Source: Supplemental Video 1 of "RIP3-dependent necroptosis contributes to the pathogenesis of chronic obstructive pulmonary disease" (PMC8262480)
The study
The authors expose mice to cigarette smoke, and lung epithelial cells and organoids to cigarette smoke extract (CSE). They study which forms of programmed cell death occur and how macrophages respond to the treated cells.

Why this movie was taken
It is one of two live recordings of mouse lung epithelial cells (MLE-12 line) cocultured with mouse bone marrow-derived macrophages. Here the MLE-12 cells were treated with CSE combined with GSK'872, an inhibitor of the kinase RIP3; in the companion movie they received CSE with the pan-caspase inhibitor Z-VAD. MLE-12 cells are red (in the related experiments, CellTrace Far Red) and macrophages green (CFSE); both dyes label whole cells and do not report death. The frames also show a grey transmitted-light-like image and a blue arrow, which the paper does not explain. Single panel; swept-field confocal, 60× objective, one image every 15 min according to the methods. No clock or scale bar is visible, and the time since mixing is not stated.

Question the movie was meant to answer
How do the macrophages interact with the treated epithelial cells, and what becomes of the epithelial cells over time?

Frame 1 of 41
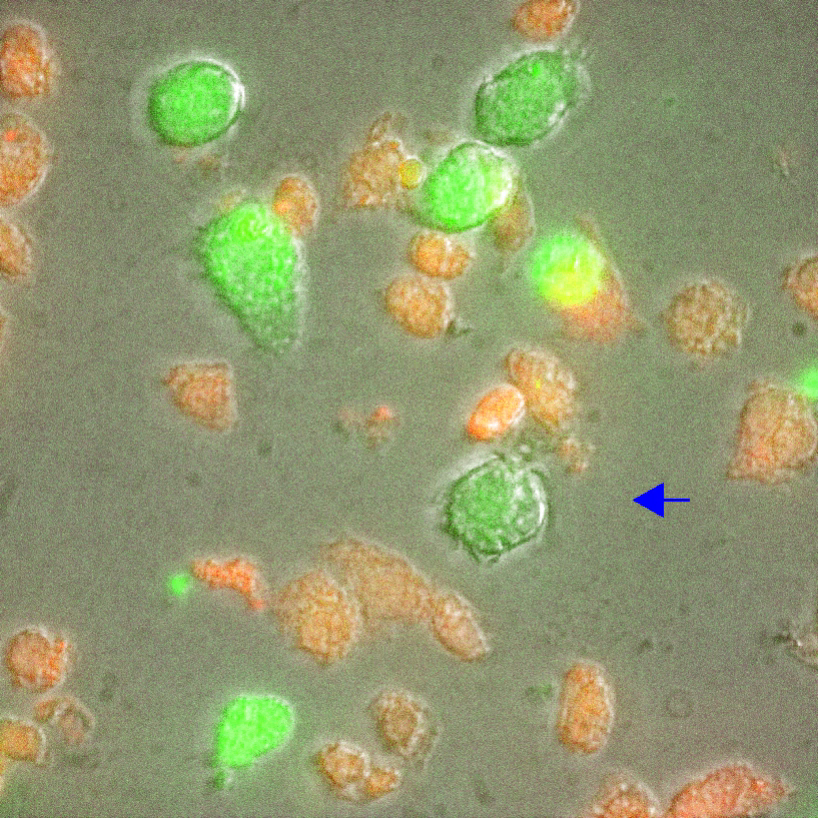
This coculture pairs MLE-12 cells, a mouse stand-in for alveolar type II epithelium, with bone marrow-derived macrophages that can clear them. Normally, a cell dying by apoptosis exposes phosphatidylserine and other "eat-me" signals; macrophages bind it, extend actin-driven membrane around it and digest it in a phagosome (efferocytosis), before it can leak its contents. Cigarette smoke extract injures the epithelium, and GSK'872 blocks RIP3 kinase and so should restrain necroptosis while leaving caspase-dependent apoptosis possible. The recording tests whether macrophages engage and clear cells injured under those conditions.

The epithelium already looks stressed: instead of a joined sheet, most MLE-12 cells are isolated, rounded and granular, several are small or lobed, and labelled fragments lie between them, though a few remain spread or angular. This fits injury and possibly apoptosis, but detachment or recent plating could also round cells, and the dyes do not report death. The CFSE-labelled macrophages are mostly round, two are tapered (a large one and a smaller one apart from the main group), and the one beside the arrow has a ruffled margin near an epithelial pair. Several touch MLE-12 cells. Both dyes coincide in a small body between two cells and in one macrophage resting against a spread epithelial cell. In that macrophage the mixed signal occupies only the part lying over the epithelial cell, while the part beyond it carries CFSE alone, so overlap in depth is more likely than uptake.

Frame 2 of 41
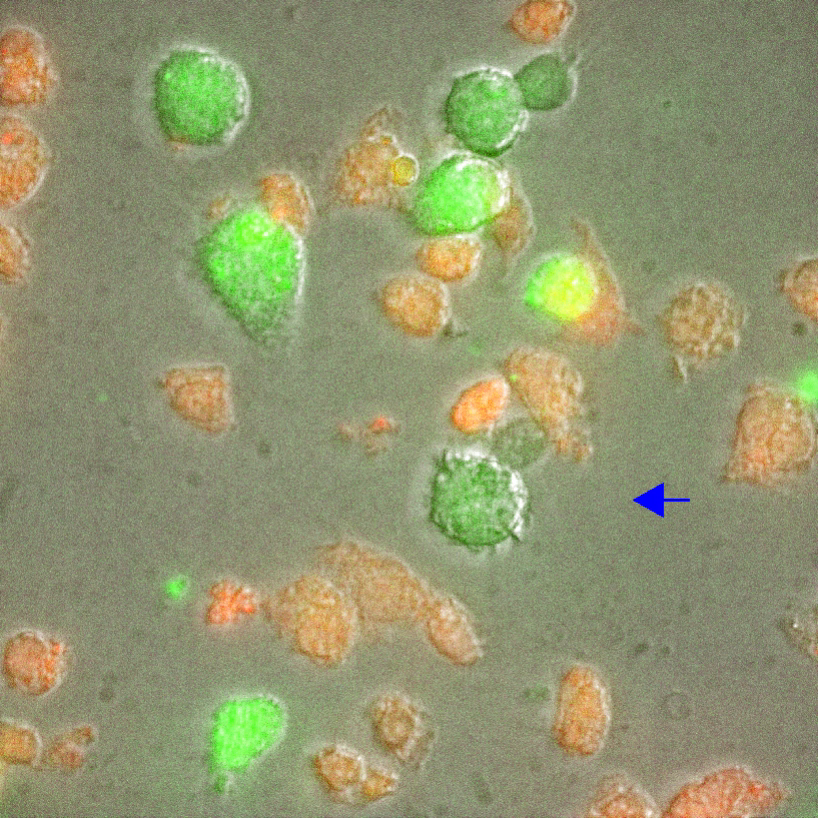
The macrophages are reshaping their surfaces while holding contact with the epithelium, but no MLE-12 cell is clearly engulfed over this interval, nominally 15 min. The macrophage near the arrow and the epithelial pair beside it have shifted together, by about a fifth of the macrophage's width, while untouched MLE-12 cells stayed in place, so the three are mechanically coupled; the macrophage is probably pulling. A smooth, faintly CFSE-labelled globe now sits between it and the pair. The macrophage near the top, previously one broad oval, is now a rounder body with a similar dim globe beside it. These are probably large blebs or thin-walled protrusions, formed where cortical actin loosens and cytoplasm flows out. A neighbouring cell emerging from overlap is also possible, and neither globe encloses a target.

Contacts elsewhere persist, including the doubly labelled macrophage against its epithelial neighbour; without a change in that overlap, uptake remains unproven. The small doubly labelled body still adheres to its epithelial cell. Most MLE-12 cells keep their outlines and dye, so there is no widespread lysis, although one elongated epithelial fragment has contracted into a compact, lumpy cluster, consistent with continuing breakdown.

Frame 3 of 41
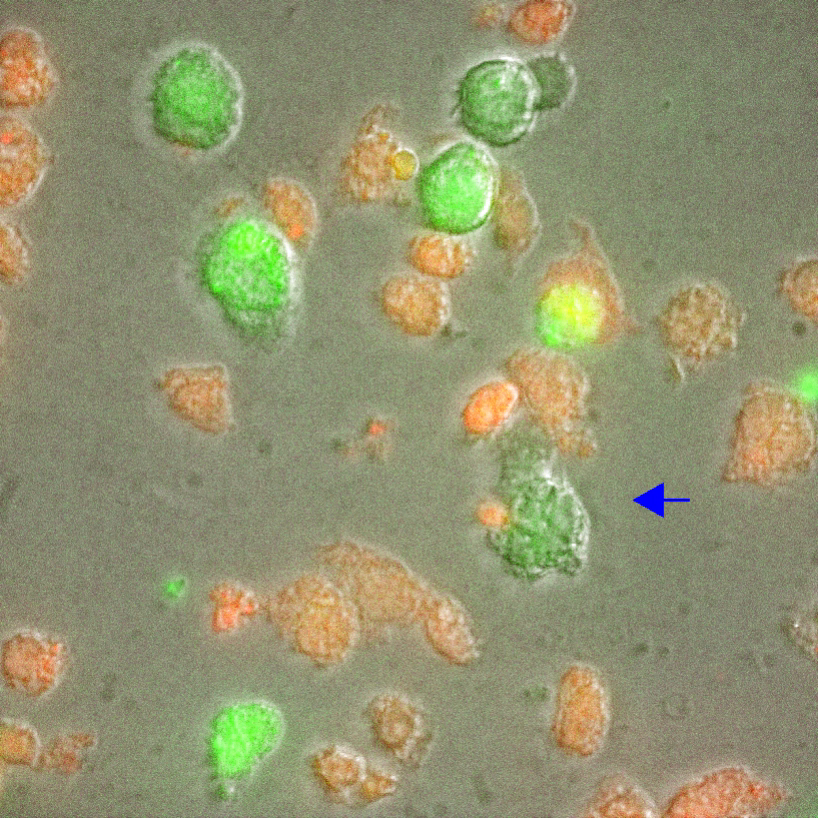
The macrophage beside the arrow is actively crawling. It has moved more than half its own width while neighbouring MLE-12 cells shifted only slightly, and the dim globe now appears as a broad extension reaching the epithelial pair. That continuity favours a macrophage protrusion over a separate cell, though overlap is still possible. A small, compact MLE-12-labelled body has appeared at its trailing side, where the macrophage previously sat. No MLE-12 dye was visible there through the macrophage before, so the body was probably not uncovered; it more likely arrived from the medium or a neighbour and stuck. Because it protrudes from the edge, it is attached rather than demonstrably engulfed.

The doubly labelled macrophage has slid across its epithelial neighbour, but the MLE-12 dye stayed with the spread cell: the mixed signal again marks only the area of overlap, and the part of the macrophage beyond that cell carries little MLE-12 dye. This favours a macrophage lying over or under the cell rather than one carrying internalized material. The large tapered macrophage has retracted its tail, probably by actomyosin contraction. Most MLE-12 cells remain intact, so macrophage motility is outpacing epithelial breakdown.

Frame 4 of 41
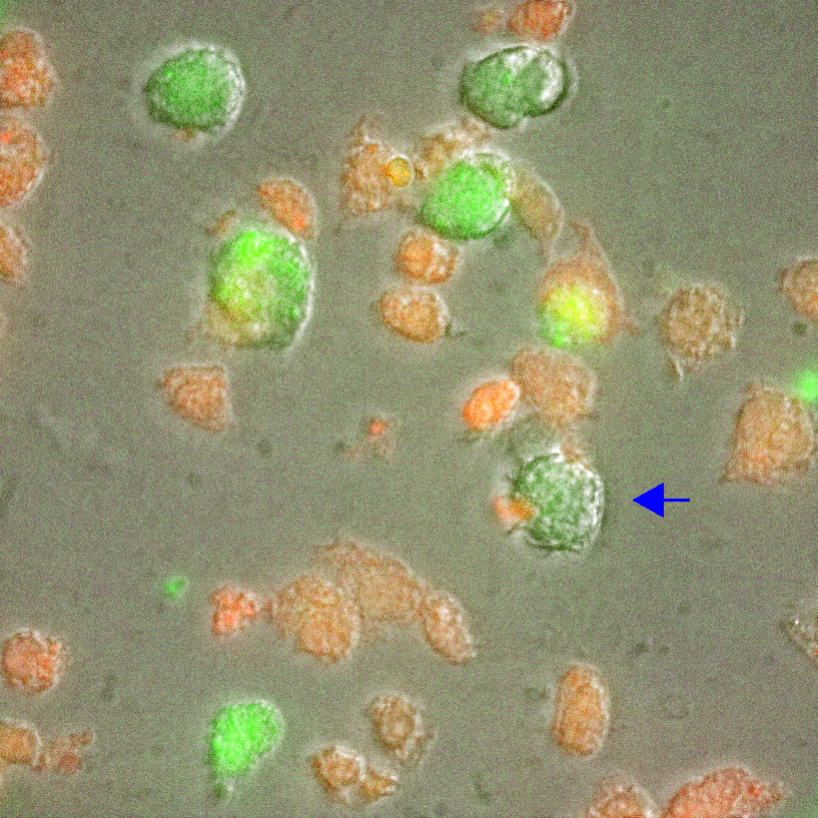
Macrophages are now gathering epithelial material at their surfaces, although closed engulfment is still not shown. The macrophage beside the arrow has pulled in its broad extension and rounded up. The small MLE-12-labelled body travelled with it and now reaches across its margin, so it is tethered or partly enclosed; simple uncovering of debris left on the substrate is less likely. Phagocytic receptors and actin probably hold it there.

The large macrophage has broadened, and mixed signal fills one side and extends beyond its edge. That suggests new contact with an epithelial cell or early uptake, but a cell lying above or below it would look similar. A granular MLE-12 body has also appeared beside the central macrophage, either uncovered as that macrophage shifted or settled from the medium.

The upper macrophage's globe has drawn back against its body, favouring a reversible protrusion, though two overlapping cells remain possible. Most MLE-12 cells persist with their dye.

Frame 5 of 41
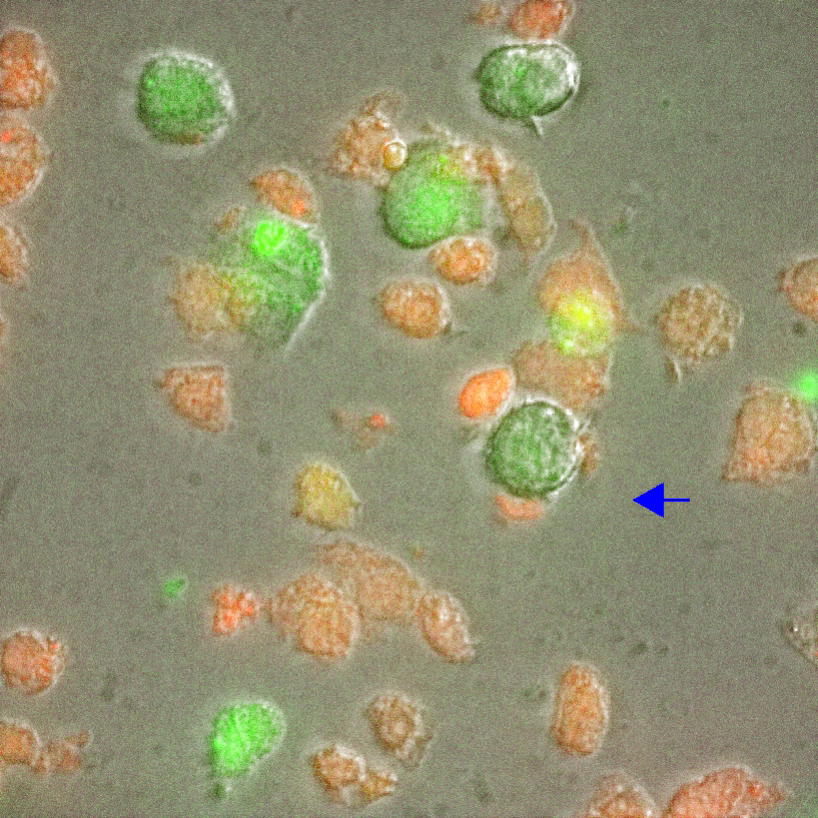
The macrophages are probing and moving between epithelial cells rather than completing engulfment. The macrophage beside the arrow has crawled more than half its width to press against the bright, compact MLE-12 cell and its neighbour. The small epithelial body stayed almost in place and now lies outside its rear edge, so the tethering or partial enclosure I inferred last time looks wrong: it was probably a surface contact that did not hold.

The large macrophage has flattened, with a broad leading margin, and much of its mixed signal now resolves into a granular MLE-12 cell projecting from its side. That favours overlap or adhesion over uptake. The central macrophage has shifted and spread against granular epithelial material, and a small MLE-12 cell beneath it was displaced, probably pushed.

The upper macrophage is a single oval again, supporting a reversible protrusion. A doubly labelled cell has appeared in an empty area, probably settled from the medium; its identity is uncertain.

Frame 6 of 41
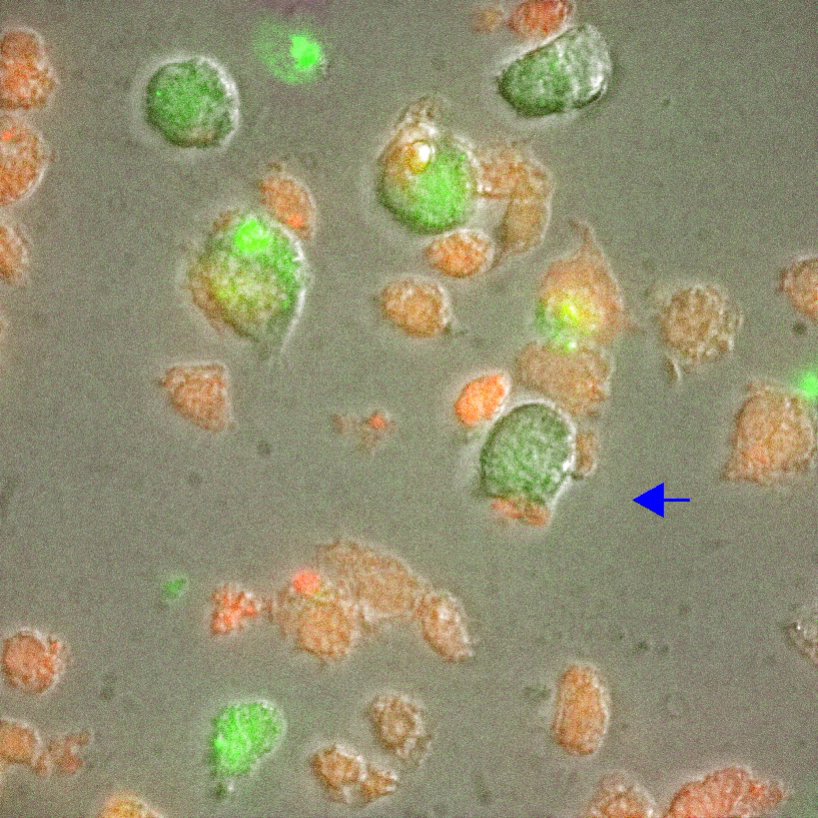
Two macrophages now appear to be taking in whole epithelial cells or large parts of them, the strongest sign of engulfment so far. The central macrophage has moved onto the granular MLE-12 cell beside it: most of that cell and its refractile body now lie inside the macrophage's rounded outline, with only a tip projecting. The large macrophage has drawn in its broad margin, and the granular cell that stuck out of its side now sits largely within its contour. Actin-driven cups closing around bound targets would explain both, revising my earlier preference for adhesion or overlap in the large macrophage; one cell lying over another is still not excluded.

The macrophage near the arrow has extended its margin around the small MLE-12 body it seemed to have left, so that contact did hold after all. The doubly labelled macrophage, by contrast, is fading and shrinking: the CFSE that filled a round body at the start has contracted to a bright spot over the spread epithelial cell plus a few granules at that cell's edge. Fragmentation, thinning or slipping beneath the cell could explain this; bleaching or a change of focus accounts for only part of it. The doubly labelled cell that appeared last time in open space is gone, fitting a loosely attached or floating cell. Most other MLE-12 cells barely changed, so loss is concentrated at macrophage contacts.

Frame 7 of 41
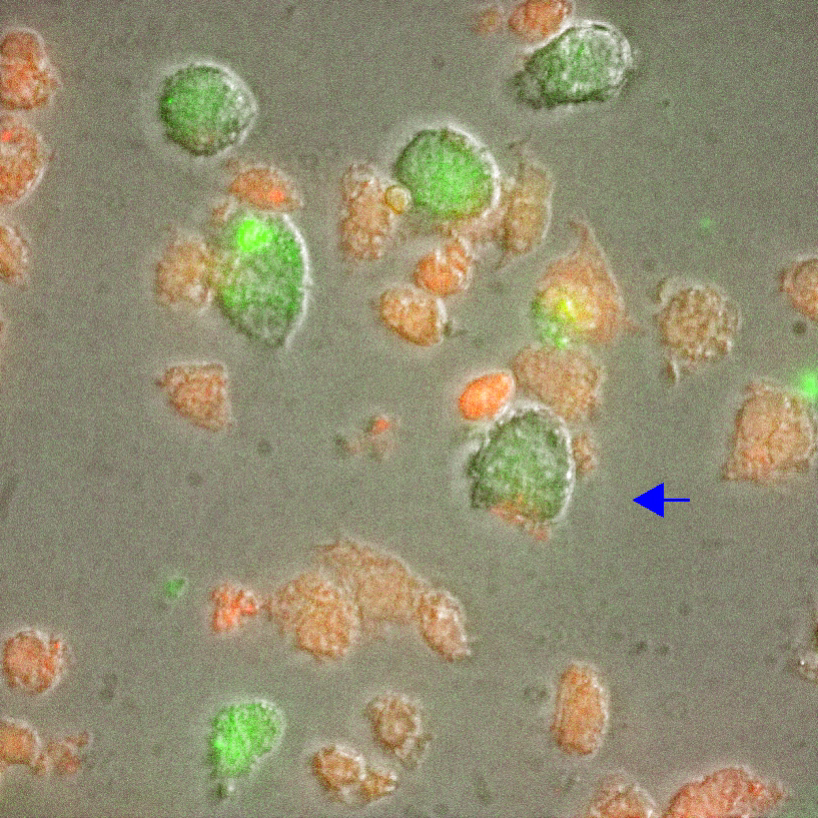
The macrophages are crawling over epithelial cells and off again, not keeping them. The central macrophage has moved about half its width away, and the granular MLE-12 cell it seemed to enclose is back outside, still dyed, with the small refractile body between them. The large macrophage has drawn in to a smooth, narrow shape, leaving its granular cell beside it, joined only by a strip of mixed signal. The engulfment I inferred last time was therefore wrong for both: they had probably spread over these cells, or begun cups that failed to close. Weak or patchy "eat-me" signals could explain such release, but that is a guess.

These contacts exert force: the MLE-12 cell atop the large macrophage has turned and flattened along its edge, and the one below the central macrophage has shifted and creased. Beside the arrow, the small epithelial body now lies mostly within the macrophage's ruffled margin. It is the better candidate for uptake, although the macrophage may simply be lying over it.

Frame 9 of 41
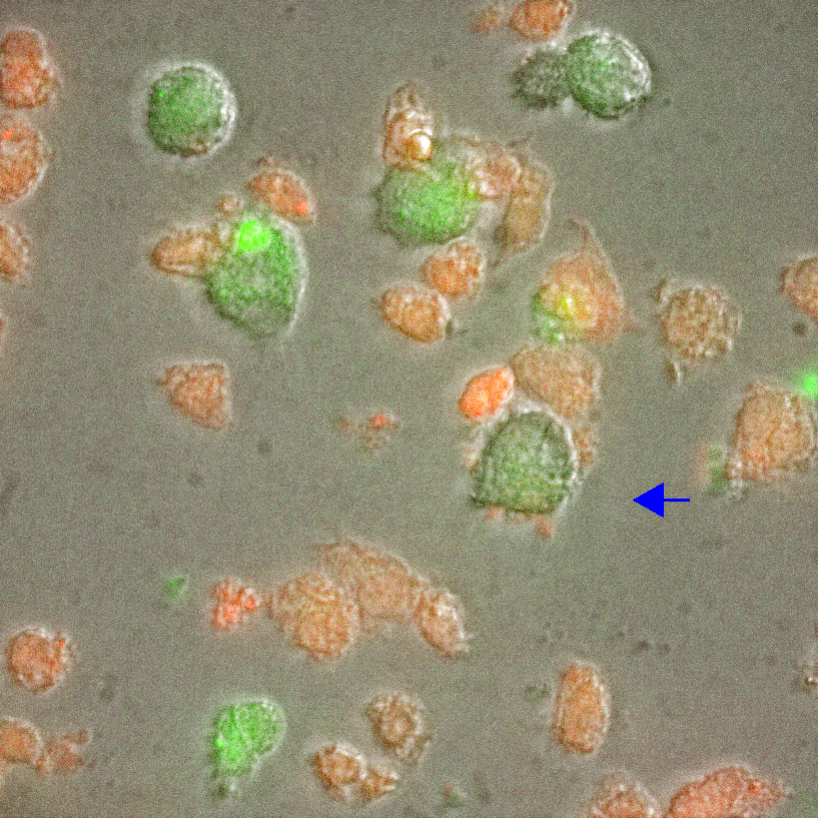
The central macrophage is pulling on the epithelium without enclosing it. As it crawled about a third of its width away from the granular MLE-12 cell's new position, that cell swung from its side to its top, moving nearly its own length. MLE-12 cells without macrophage contact hardly moved, so adhesion and actomyosin traction probably drove this. The refractile body travelled with the MLE-12 cell and may be a bleb or attached fragment. On the opposite side, the macrophage has uncovered more epithelial material, showing again that overlap is not uptake.

The large macrophage has rounded up, and the MLE-12 cell at its side has narrowed into a spindle pointing into it, suggesting tension or partial ingestion. Beside the arrow, less of the small epithelial body now protrudes, which fits slow uptake or further covering.

The upper macrophage moved off while its dim globe stayed behind, first joined by a neck. This weakens my reading of a simple reversible protrusion; it could be a trailing lobe or a second, weakly labelled cell.

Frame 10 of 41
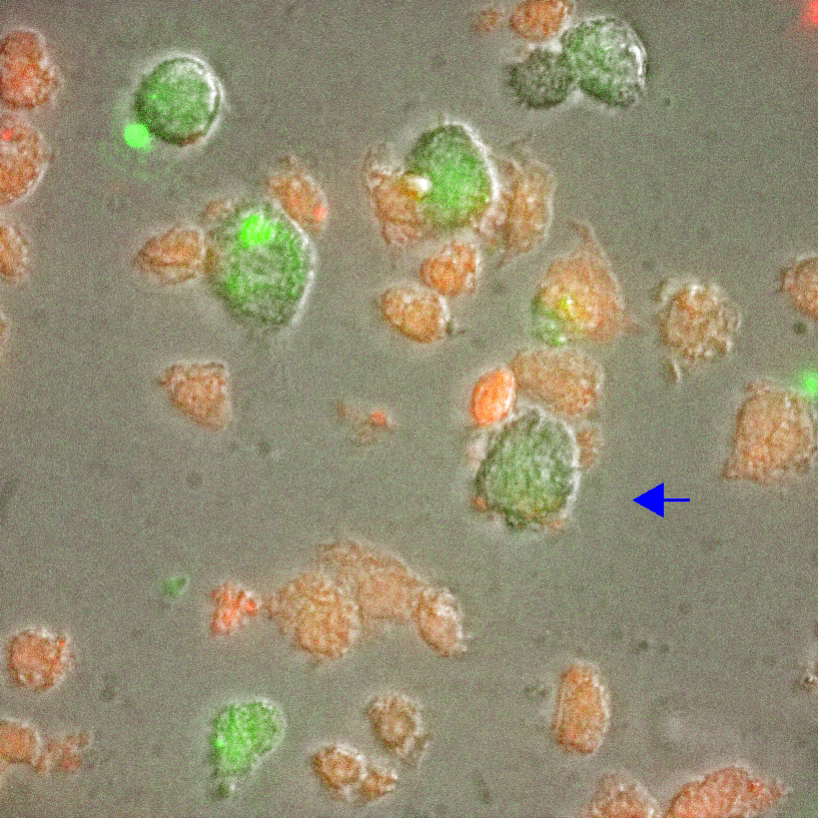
The central macrophage still handles its epithelial target without swallowing it. As it crawled about a quarter of its width and contracted into a smooth oval, the granular MLE-12 cell swung from its top to its side, opposite to the last swing, and now lies stretched along the macrophage's flank. Its refractile body sits at their interface. Adhesive contact under changing traction explains this, while untouched MLE-12 cells stayed put.

The large macrophage has spread into a rounder shape, and its spindle-shaped neighbour has shifted outward and become oval, still attached by a mixed-signal strip. This recoil favours released tension over the partial ingestion I considered. Beside the arrow, the macrophage margin has advanced over most of the protruding epithelial material, leaving small tags, consistent with continued uptake or simple covering.

The upper macrophage's dim globe now has its own rounded outline, favouring a second, weakly labelled cell. An intensely CFSE-labelled sphere has appeared by another macrophage, probably floating macrophage debris rather than something it shed.

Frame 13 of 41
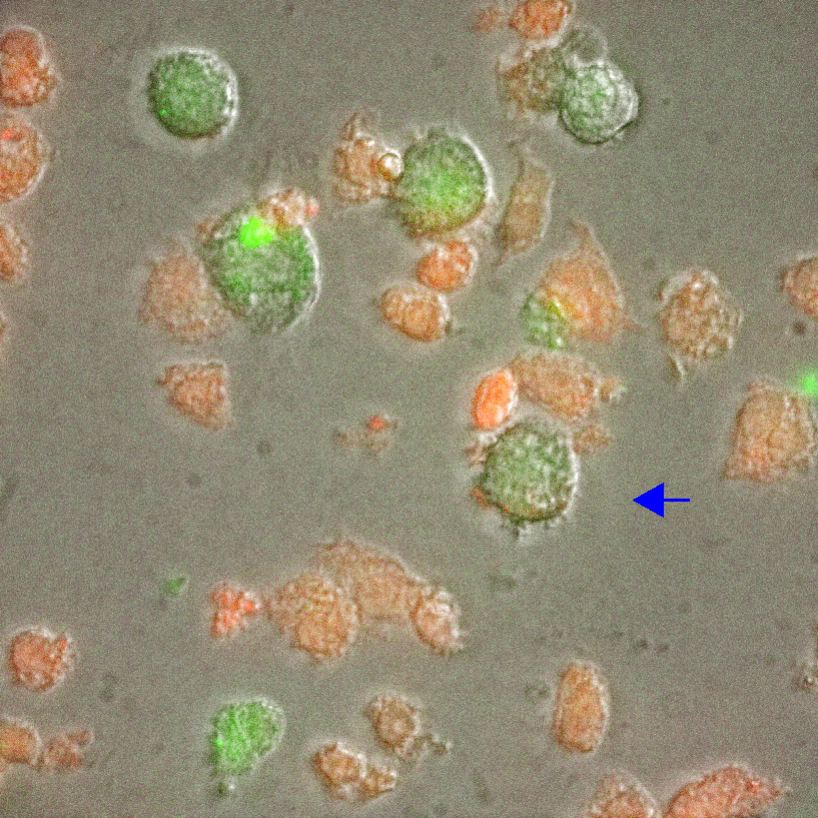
The macrophages keep working on the same few epithelial cells, and two of those cells now look more damaged. The MLE-12 cell atop the large macrophage held its oval outline until the last step, then crumpled into a lumpy body drawn onto the macrophage's rim, consistent with collapse, partial uptake or both. The cell at its side has instead broadened and lost contrast, either by respreading or by swelling; retained dye argues against complete lysis.

The central macrophage drew its granular target over its edge, then let it out again, now ragged, with the refractile body a clear sphere between them, probably a bleb. That again indicates grip without closure. Beside the arrow, the macrophage has rounded, and MLE-12 signal lies along the inside of its lower margin and, more faintly, over its centre, where there was none at the start. That strengthens the case for uptake of fragments.

Beside the upper macrophage, a granular, MLE-12-labelled body with a clear bleb next to it has appeared within the last step where the dim globe sat. The globe carried CFSE but scarcely any MLE-12 dye until then, and a hidden epithelial cell should have shown its dye, so epithelial material probably drifted or was pulled into contact. Whether the globe was a lobe or a second, weakly labelled macrophage stays open.

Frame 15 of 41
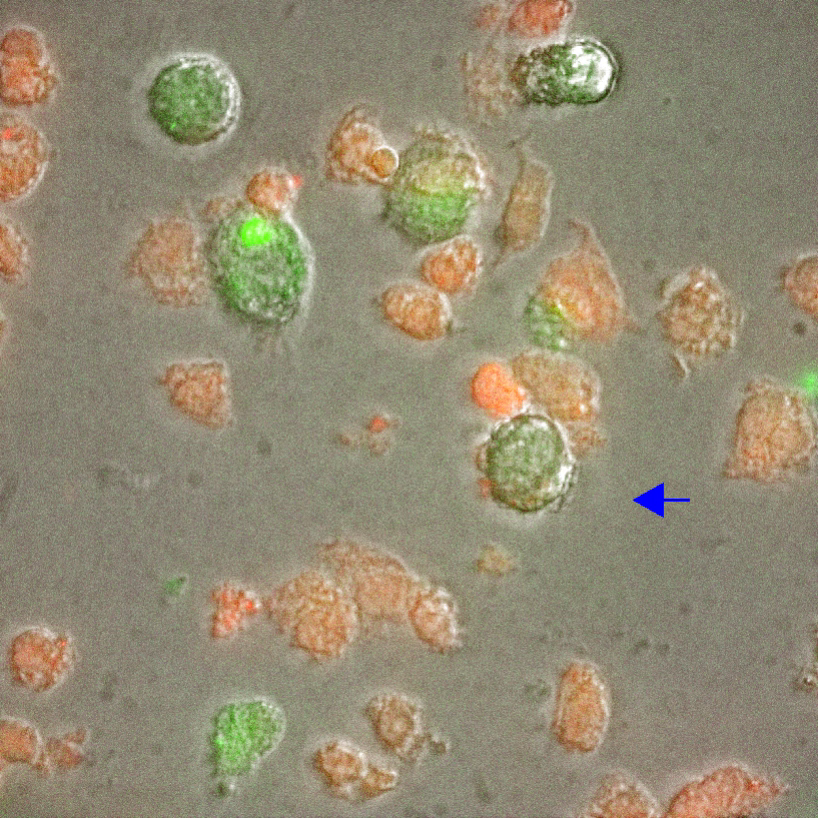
The macrophages are again letting go of some epithelial cells while crawling onto others. The large macrophage has narrowed; the MLE-12 cell at its rim has come off as a compact, rounded body, and the one at its side has drifted outward. My suggestion of partial uptake at its rim now looks wrong, since that cell emerged whole.

The upper macrophage roughened, then elongated across its epithelial neighbour. The neighbour's clear bleb is gone, and its exposed part is displaced and ghostly pale, from covering, flattening or leakage of contents.

The central macrophage now has a granular, doubly labelled region in its upper half, bulging past its edge. This is a candidate for engulfment, but a cell it slid off would look similar.

The sphere on its other target now carries MLE-12 dye, supporting an epithelial bleb.

Beside the arrow, the macrophage contracted, leaving a labelled tag at its edge. The MLE-12 dye over its centre did not drop as it contracted but kept rising, which fits partial uptake with some fragments still outside; fragments bound to its surface are the main alternative. The bright MLE-12 cell above it rounded and smoothed, perhaps through swelling or lifting.

